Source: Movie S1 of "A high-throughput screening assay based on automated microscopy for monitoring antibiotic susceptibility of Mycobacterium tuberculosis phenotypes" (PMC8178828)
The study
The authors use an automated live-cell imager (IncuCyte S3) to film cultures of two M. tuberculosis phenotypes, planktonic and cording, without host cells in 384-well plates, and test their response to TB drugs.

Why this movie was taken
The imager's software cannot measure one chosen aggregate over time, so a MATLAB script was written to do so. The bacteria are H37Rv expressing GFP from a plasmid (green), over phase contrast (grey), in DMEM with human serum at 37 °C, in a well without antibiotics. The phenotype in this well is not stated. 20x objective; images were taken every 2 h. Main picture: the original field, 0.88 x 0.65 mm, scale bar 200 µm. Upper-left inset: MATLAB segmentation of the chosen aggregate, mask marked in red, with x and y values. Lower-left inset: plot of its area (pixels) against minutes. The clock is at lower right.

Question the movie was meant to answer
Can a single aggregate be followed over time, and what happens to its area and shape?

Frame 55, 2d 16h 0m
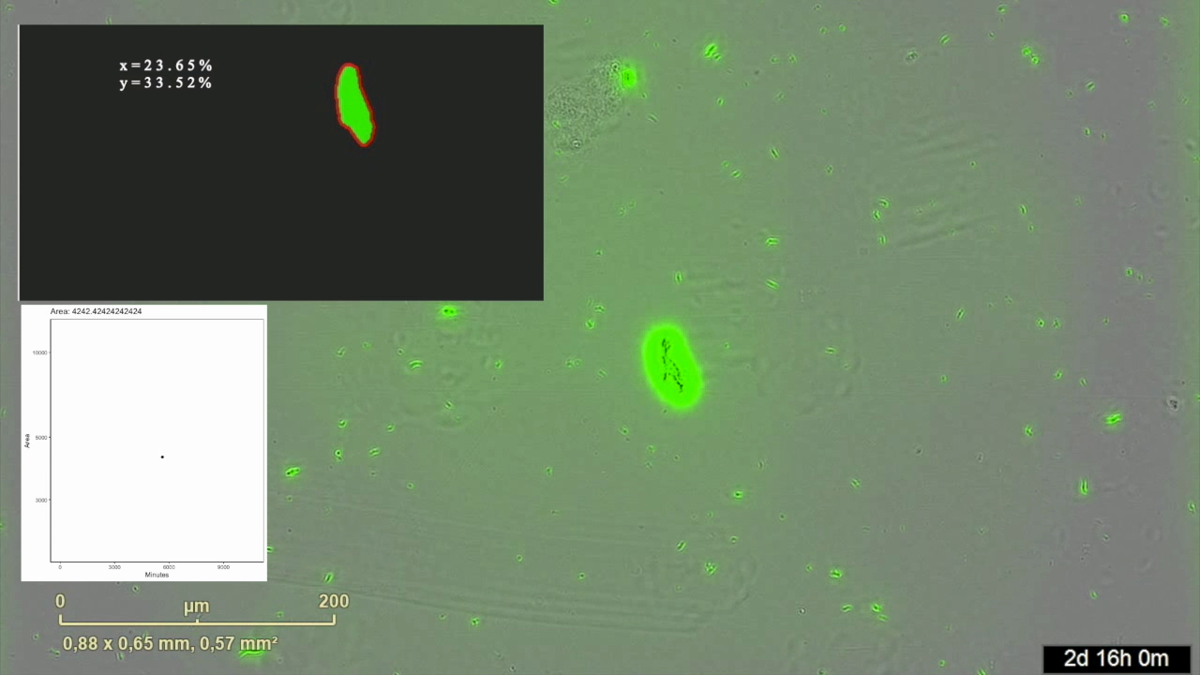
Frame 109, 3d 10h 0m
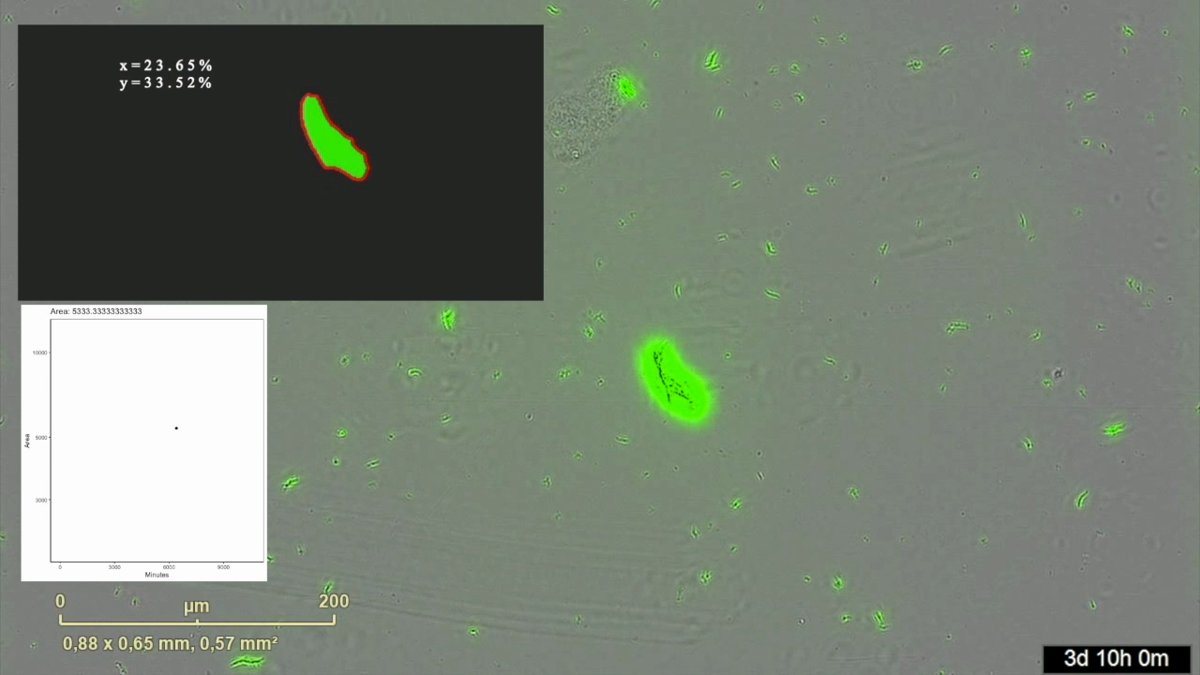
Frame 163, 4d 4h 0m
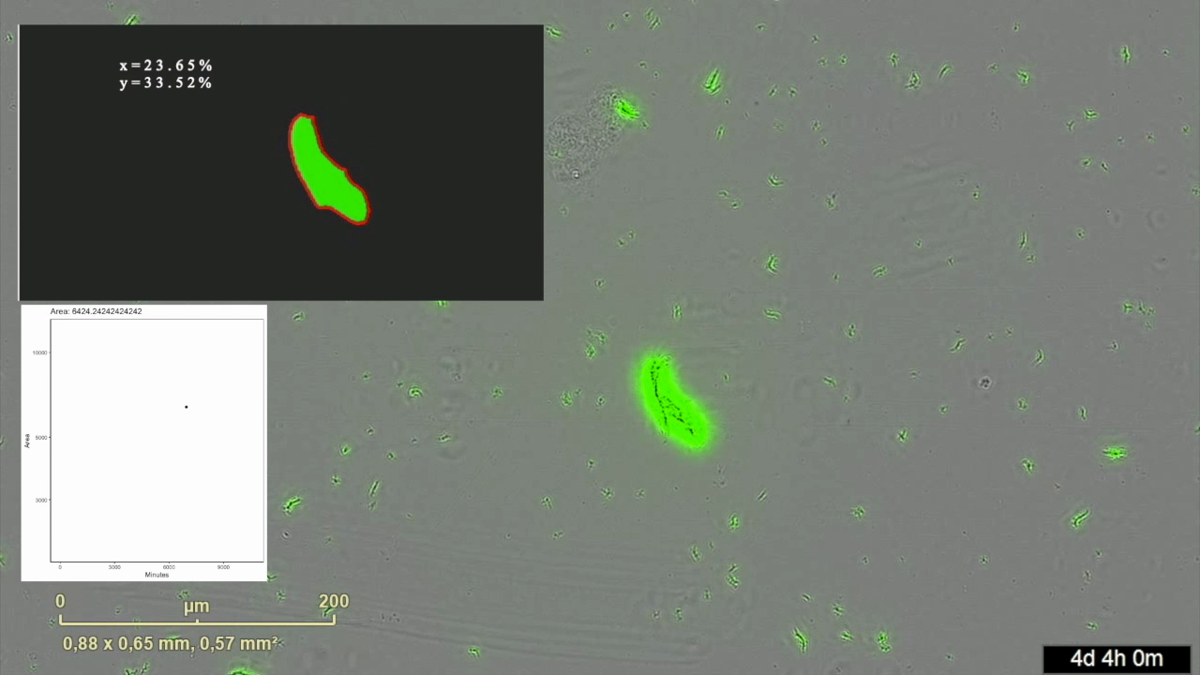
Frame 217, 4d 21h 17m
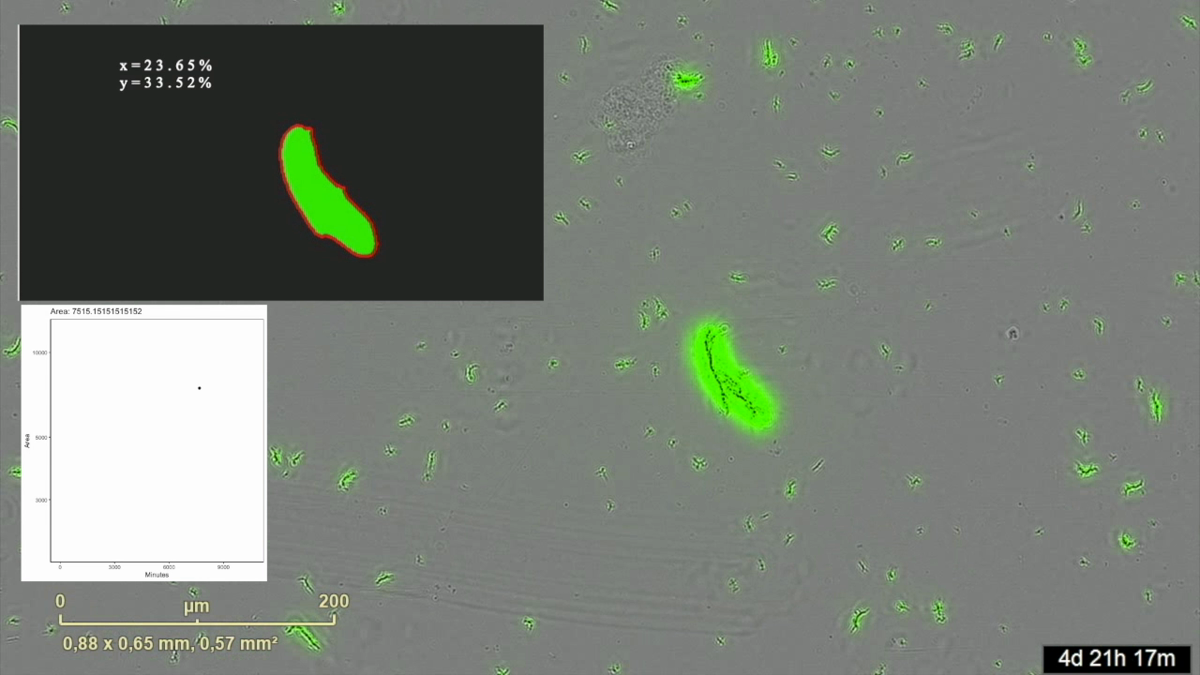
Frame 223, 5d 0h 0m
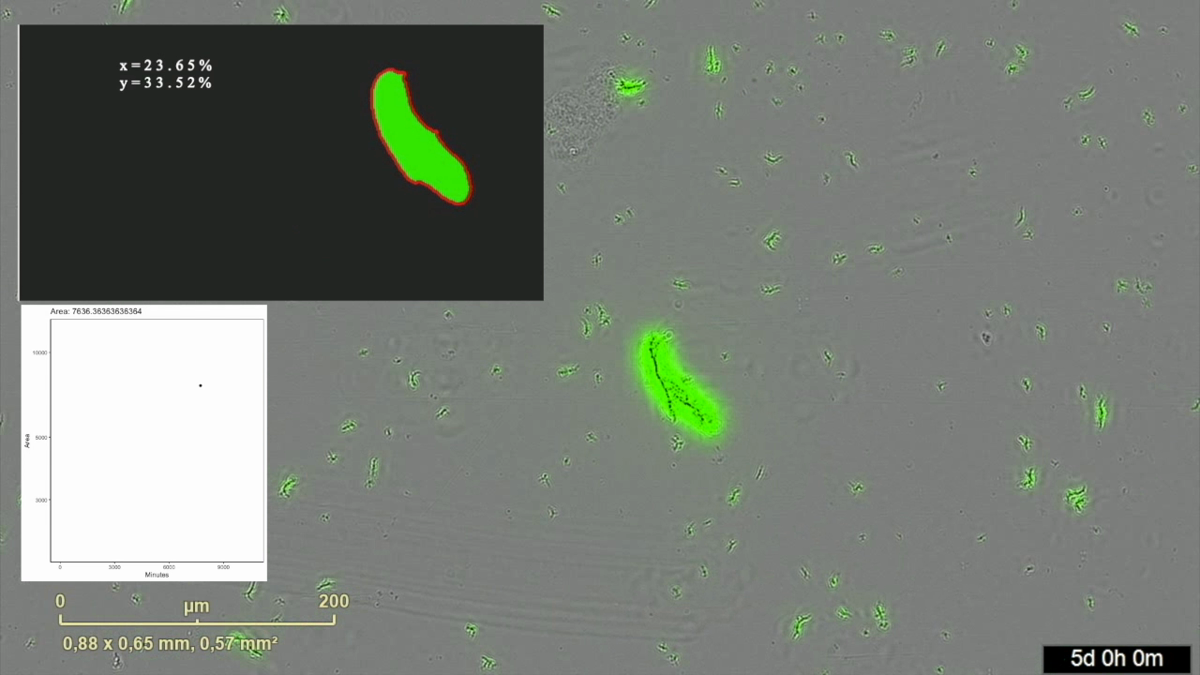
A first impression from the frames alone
The printed area may be a real growth curve replayed in equal area steps on a log axis, not a meaningless ramp. The notes reject the printed area because it rises by exactly 121.21 (12,000/99) and runs out of step with the clock. The plotted dot does agree with it. The dot reaches the 5,000 tick when the print reads 5,091 (frame 94) and the 10,000 tick when it reads 10,061 (frame 340). Readings between and below (3,636 at frame 24, 7,152 at frame 200, 8,727 at frame 273) fall where a logarithmic axis would put them and off a linear one, by my reading of the small panels. The dot's horizontal steps are uneven. That is what a 100-frame animation stepped along area instead of time would give, so the x value would be when the aggregate had that area, not the image on show. This would correct the notes: the number is out of step with the picture but may still record measured growth. Sorting by area would also hide any shrinkage by reordering points. The software mechanism is my inference.

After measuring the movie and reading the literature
Movie's area readout is real but mistimed
The area number in this tuberculosis movie comes from a real, published growth curve of the same clump, but it is replayed in equal steps of area rather than time, so early on it reads up to about twice the area recorded for the image being shown.

The movie follows one M. tuberculosis aggregate elongating without antibiotic. The question is whether the area printed in its small plot says anything about that growth. It does, but not about the image beside it. One limit comes first: the plotting script and raw table are not published, so the software remains inferred, and there is only one movie.

The plot's vertical axis is logarithmic: the gaps between 3,000, 5,000 and 10,000 give 281.5 and 281.2 pixels per decade. On that axis the dot matches the label in 50 of 50 clean states, within 1.7%, while a linear axis misses by up to 39%.

The paper settles the meaning. Figure S2 plots this aggregate's growth in time order on the same kind of axis. I digitised it by hand. Its largest value, 12,001, divided by 99 gives the odd increment of 121.2, so the label counts through equal slices of area. All 68 distinct dot positions lie on that curve when its points are joined in order of area; 66 do when joined in order of time. Only two positions can tell the orders apart, and both favour area. In frames 177-188 one dot even stays at a low point while another passes it by. Ten of 17 two-dot states are not explained by my simple rule.

Figure S2 also derives from these pictures. After removing the trend, two-hourly growth of the red-outlined mask follows it with r = 0.88 at one alignment; shuffled data never exceeded 0.46. The match is not perfect: the mask grows slightly more steeply (slope 1.084). The alignment puts the clock about 6.3 h ahead of the figure's hours. Compared with each image's recorded area, the label is nearly twice too large early (5,090 against 2,771 at frame 94), right near frame 340, and slightly low at the end.

What this hides is modest: a few small drops, and an early dip (about 2,390 to 1,970) below the range the animation shows. In the published curve the area-doubling time lengthens from about 38 h to 53 h to 97 h (projected area, not cell number). Stepping by area replaces this with a steady climb. Whether early glare inflated the first areas is untested.

The supplied MATLAB code neither measures area nor draws the plot. A 100-frame animation given area as its time variable, as R's gganimate allows, would do this; that is inference.

The result clarifies one movie and is not new biology. The real curve is in the paper's supplement; only the mistimed replay goes unmentioned.

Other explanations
(a) Meaningless counter unrelated to measurement: under 2%. The print is a counter, but 68 of 68 dot positions lie on Fig. S2.
(b) Animation stepped in time with a wrong offset: under 1%. The dot's lead over the clock runs from +32 h to -10 h and the print's steps are equal in area.
(c) Area-stepped, but points joined in time order: about 5%. It fits 66 of 68 positions and fails at the two that discriminate.
(d) The print is the area of the image on show: excluded. Image-matched Fig. S2 areas are 1,993, 2,771, 5,262 and 7,797 at frames 24, 94, 200 and 273, against prints of 3,636, 5,090, 7,151 and 8,727. Over 65 images the ratio runs from 2.01 to 0.95 and crosses 1 near image 57. Print and mask increments do not correlate positively (r = -0.24).
(e) Fig. S2 was itself sorted: excluded as plotted; it contains nine drops among 71 digitised points.
(f) Fig. S2 does not measure true size: not excluded. Early glare and the adaptive threshold in the code may bias area; the mask grew more than a fixed threshold on the displayed green did. This concerns the measurement, not the replay.

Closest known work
PMC8178828 (source; opened: text passages, Figs 1, 2, S1-S4, code): the same aggregate and the same curve, in proper time order in Fig. S2. Left as new: only that the movie's inset replays it by area, out of step with the pictures. PMC2882339 (opened in passages): M. tuberculosis microcolonies followed individually by automated microscopy, colony size roughly doubling per 24 h; different strain and support, and nothing on display timing. PMC10642369 (Mtb cords) and PMC4122790 (BactImAS) were seen as abstracts only. Searches on animation and mistimed video plots found nothing relevant.

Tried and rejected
Linear and piecewise-linear axes. Sliding a time offset between mask area and Fig. S2 gave a vague optimum near -8 h because both curves are smooth; increment correlation picks one alignment. Leaving out the red outline made early masks too small, so half of it was added; a slope of 1.084 against Fig. S2 still remained. A fixed green threshold on the main picture is unreliable before about 70 h because of glare. Predicting two-dot states from shared area bins explained 7 of 17. My first draft gave 0.39 as the largest other positive correlation; the output says 0.35.

